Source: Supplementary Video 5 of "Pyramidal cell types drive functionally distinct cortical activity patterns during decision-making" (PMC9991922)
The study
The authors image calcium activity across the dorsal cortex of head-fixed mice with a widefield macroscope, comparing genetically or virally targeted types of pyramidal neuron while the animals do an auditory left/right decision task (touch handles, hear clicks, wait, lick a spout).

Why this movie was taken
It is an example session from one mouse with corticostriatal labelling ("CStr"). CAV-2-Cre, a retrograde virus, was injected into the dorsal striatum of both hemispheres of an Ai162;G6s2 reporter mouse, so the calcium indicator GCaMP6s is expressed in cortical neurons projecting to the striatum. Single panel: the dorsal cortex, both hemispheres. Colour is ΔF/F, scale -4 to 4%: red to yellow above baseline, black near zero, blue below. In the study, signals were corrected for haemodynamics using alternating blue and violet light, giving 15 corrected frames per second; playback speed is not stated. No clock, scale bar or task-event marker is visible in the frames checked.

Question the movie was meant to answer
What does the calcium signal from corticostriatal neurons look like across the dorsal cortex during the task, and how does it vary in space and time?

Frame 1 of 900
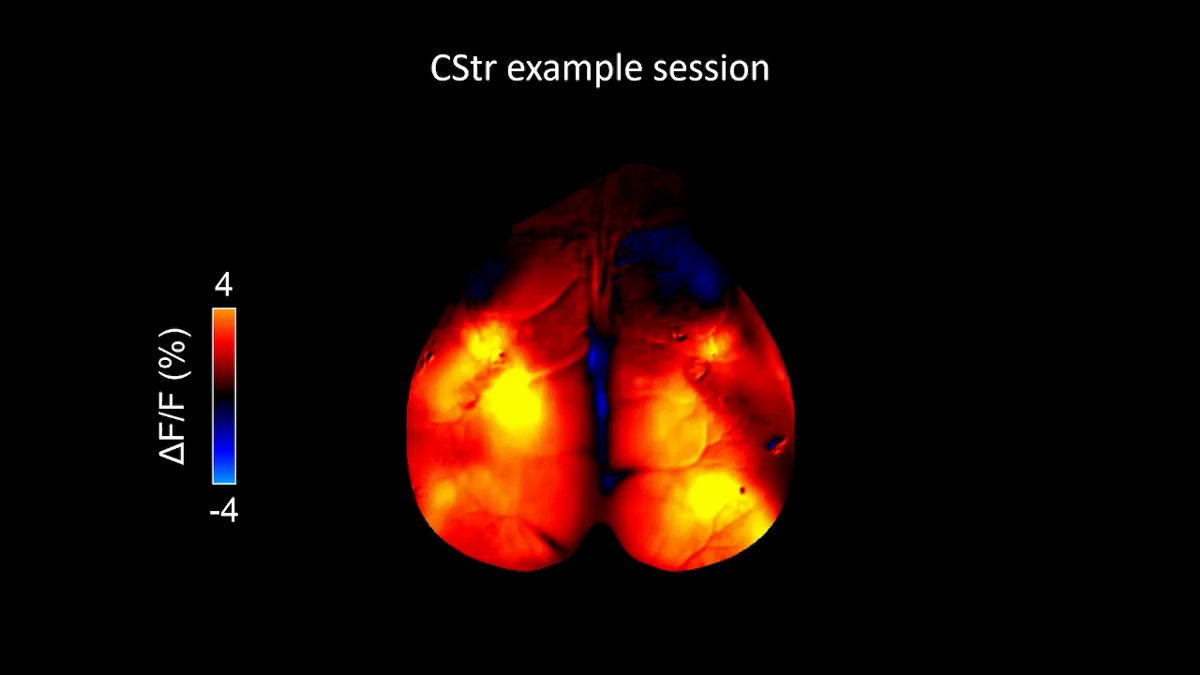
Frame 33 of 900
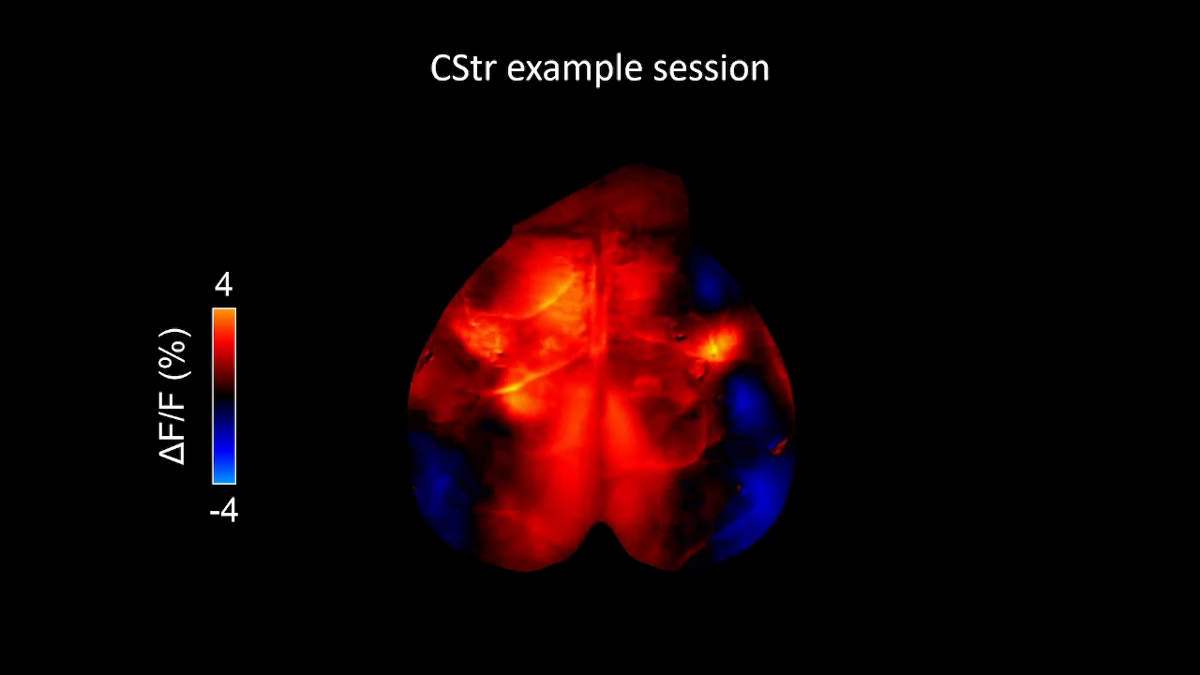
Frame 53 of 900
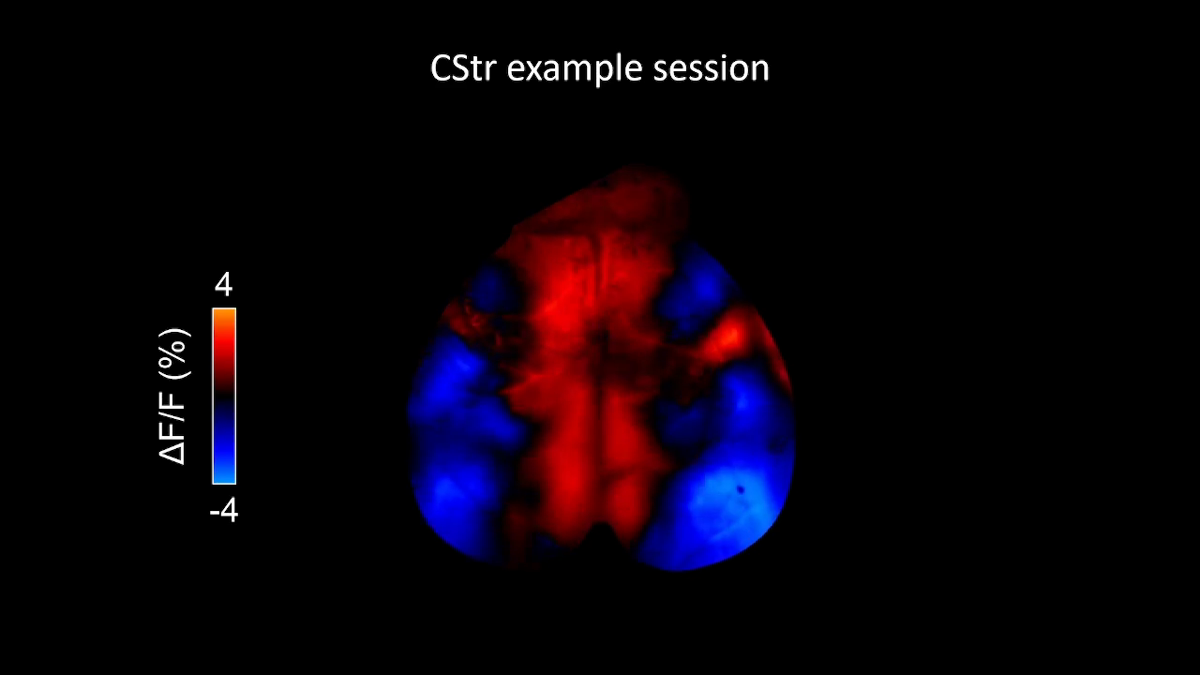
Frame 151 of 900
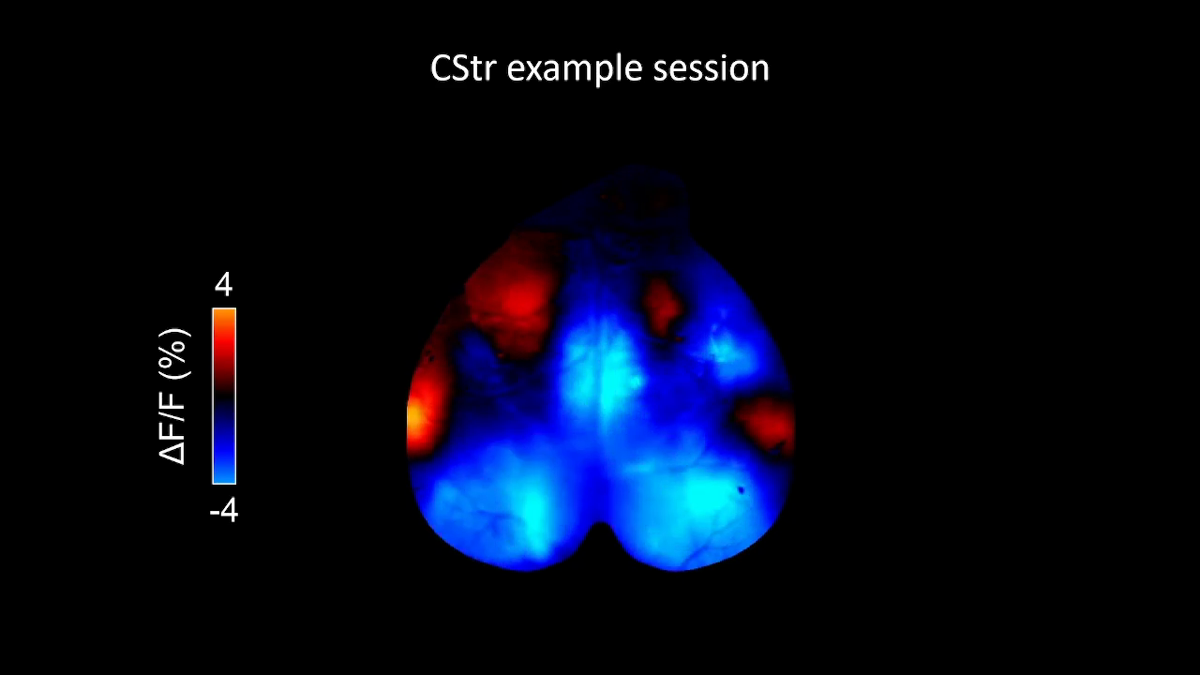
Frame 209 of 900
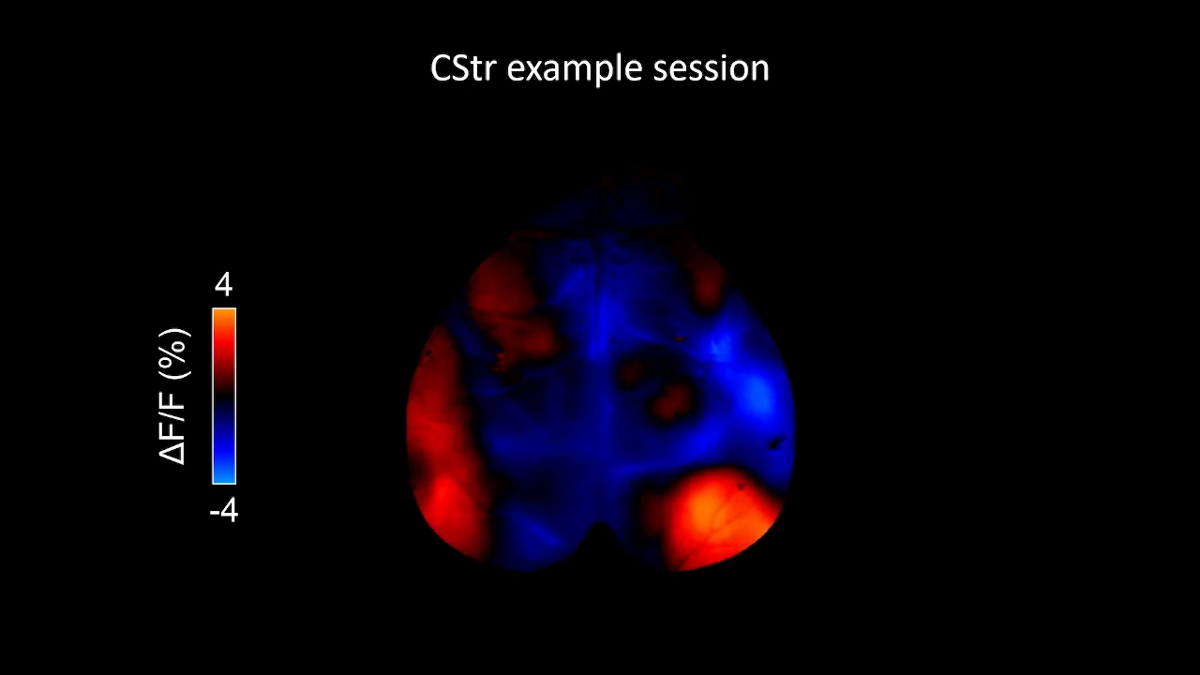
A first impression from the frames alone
A late-trial sequence appears to occur three times at a near-constant lag, including its vascular part. The notes report that frames 27-75 recur at 441-489. The ending (about 826-899) looks like a third, looser rendition: structured low, broad surge, posterior and lateral loss, then small orofacial foci in a widespread low. The filled gaps end near 141 and 559, giving visible stretches of about 350 and 341 frames. Shifting by about 414-418 frames places frame 1 near 415 (limb-related peaks, negative sinus), 26 near 440, 435 near 853, 451 near 869 and 481 near 899. The early and middle parts do not repeat: near the same offset visual cortex leads at 227, but orofacial cortex leads at 655-668. Inference: the movie probably holds a trial fragment and two fuller trials, with stereotyped late output and variable earlier output. This could recover hidden task structure from an unmarked movie.

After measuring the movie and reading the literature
Late brain-activity pattern repeats closely once
In this unlabelled recording of one mouse, nearly the same brain-wide flare and fade appears just before each of two filled-in gaps and only loosely at the end of the film, possibly because the mouse was finishing a task trial by licking, which the film alone cannot test.

A mouse working through the same task should show similar brain activity whenever it does the same thing. The first reader saw such a repeat in an unmarked corticostriatal movie. Said first: the test that would decide it, trial timestamps over many trials, cannot be run here. The claimed three-fold repeat is strong in 1 of 3 pairs.

Two stretches (about frames 77-141 and 491-561) hold no data; they are straight-line fades. This leaves a fragment and two longer stretches. The fragment's activity (1-77) is matched, better than any other 76-frame pair in the movie, by activity 416 frames later, just before the second gap (r 0.67; 99.9th percentile 0.46). In both, a broad activation fades first over posterior and lateral cortex, then along the midline, leaving small bright lateral foci. The match holds with sinus and bulb excluded and the whole-cortex mean removed.

The third rendition is weak. Searches find their best match at the expected phase (lags 406-408 and 822), but r is only 0.24-0.41. Among all window pairs the first-to-third match is only about the 90th percentile, and the second-to-third match is not significant with 160-frame windows (p 0.115). The second stretch has two surges where the third has one, and visual cortex ends far less low in the third. Likeness grows towards the end in the strong pair only.

The middle parts do not repeat (r 0.05-0.08), but the task randomises initiation, stimulus and delay durations, so fixed-lag comparison would blur them anyway and cannot show that earlier activity is truly more variable. The vascular claim fails: the anterior sinus in the first pair matches better at an unrelated time (0.78 at frame 305, against 0.45 aligned).

The likely cause is ordinary. Published corticostriatal averages rise at initiation, fall, and rise more strongly at the response, and the authors note that movements such as licking outweigh stimulus responses. A licking-and-aftermath pattern late in each trial would give what is seen. That the gaps are trial boundaries is inference, helped by quasi-regular cuts in the other three movies but not by repeats there: only 3 of 21 segment pairs match before cuts at uncorrected p<0.05.

Playback speed could not be recovered, so the lag has no value in seconds. Beyond the published averages, what remains is one close single-trial-like repeat in one mouse.

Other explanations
1) Recurrent spontaneous or movement motif (fidget, grooming, arousal) not tied to trials, about 15%. For: movement dominates this signal; weak third match; no reliable repeat in other movies. Against: the best matches fall at the same phase before gap or movie end. Untested without behaviour.
2) Chance similarity of smooth, low-dimensional activity: about 5% for the strong pair, about 30% for the third rendition. Against, first pair: best of 28,271 window pairs. For, third: 89th-91st percentile for 1-3, single-pair p 0.02-0.03, p 0.115 with longer windows.
3) Duplicated frames, splicing or the interpolation, under 2%. Against: matched stretches are visibly different images and gaps were excluded. One hitch at 607-611 (frozen, then a jump) lies outside the matched part.
4) Haemodynamic or motion residue as sole cause, about 8%. For: sinus and veins swing sharply during the surges. Against: the match survives excluding the sinus and removing the global mean, and the sinus does not reliably share the timing. Smaller veins were not masked, so a contribution remains possible.

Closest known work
Nearest opened: PMC9991922 (source): same cells and task, gives the averaged initiation/response pattern; left over is only the single-trial likeness and the late shut-off, seen strongly in 1 of 3 pairs. PMC7179949 (LocaNMF, passages opened): related task and rig; trial-averaged widefield components time-locked to lever grab and stimulus, consistent across sessions and mice; no CStr cells and no late-trial repeat measure in the passages read. PMC8385384 (FLOW portraits, passages opened): visualises activity flow in widefield movies; no corticostriatal late-trial repeat in the passages returned. Not opened: PMC6768091 (Musall 2019; not in the open collection; title only, a lead); PMC8324299 (abstract, a check: widespread movement-related activity across dorsal cortex in a visual decision task); PMC9671502 (abstract, a check: cortex-wide activity before self-initiated lever pulls).

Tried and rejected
A 415-frame stripe over the whole movie: rejected (the lag profile has only a broad low bump, r about 0.25). A stereotyped sinus component: not supported. Convergence towards trial end as a general rule: 1 of 3 pairs. Start-of-segment alignment: not significant. A general end-of-segment repeat in the other movies: 3 of 21 pairs, uncorrected. Playback or upsampling from second-difference periodicity: no usable peak, so the lag in seconds is unknown. Gap ends near 141 and 559: confirmed within a few frames.

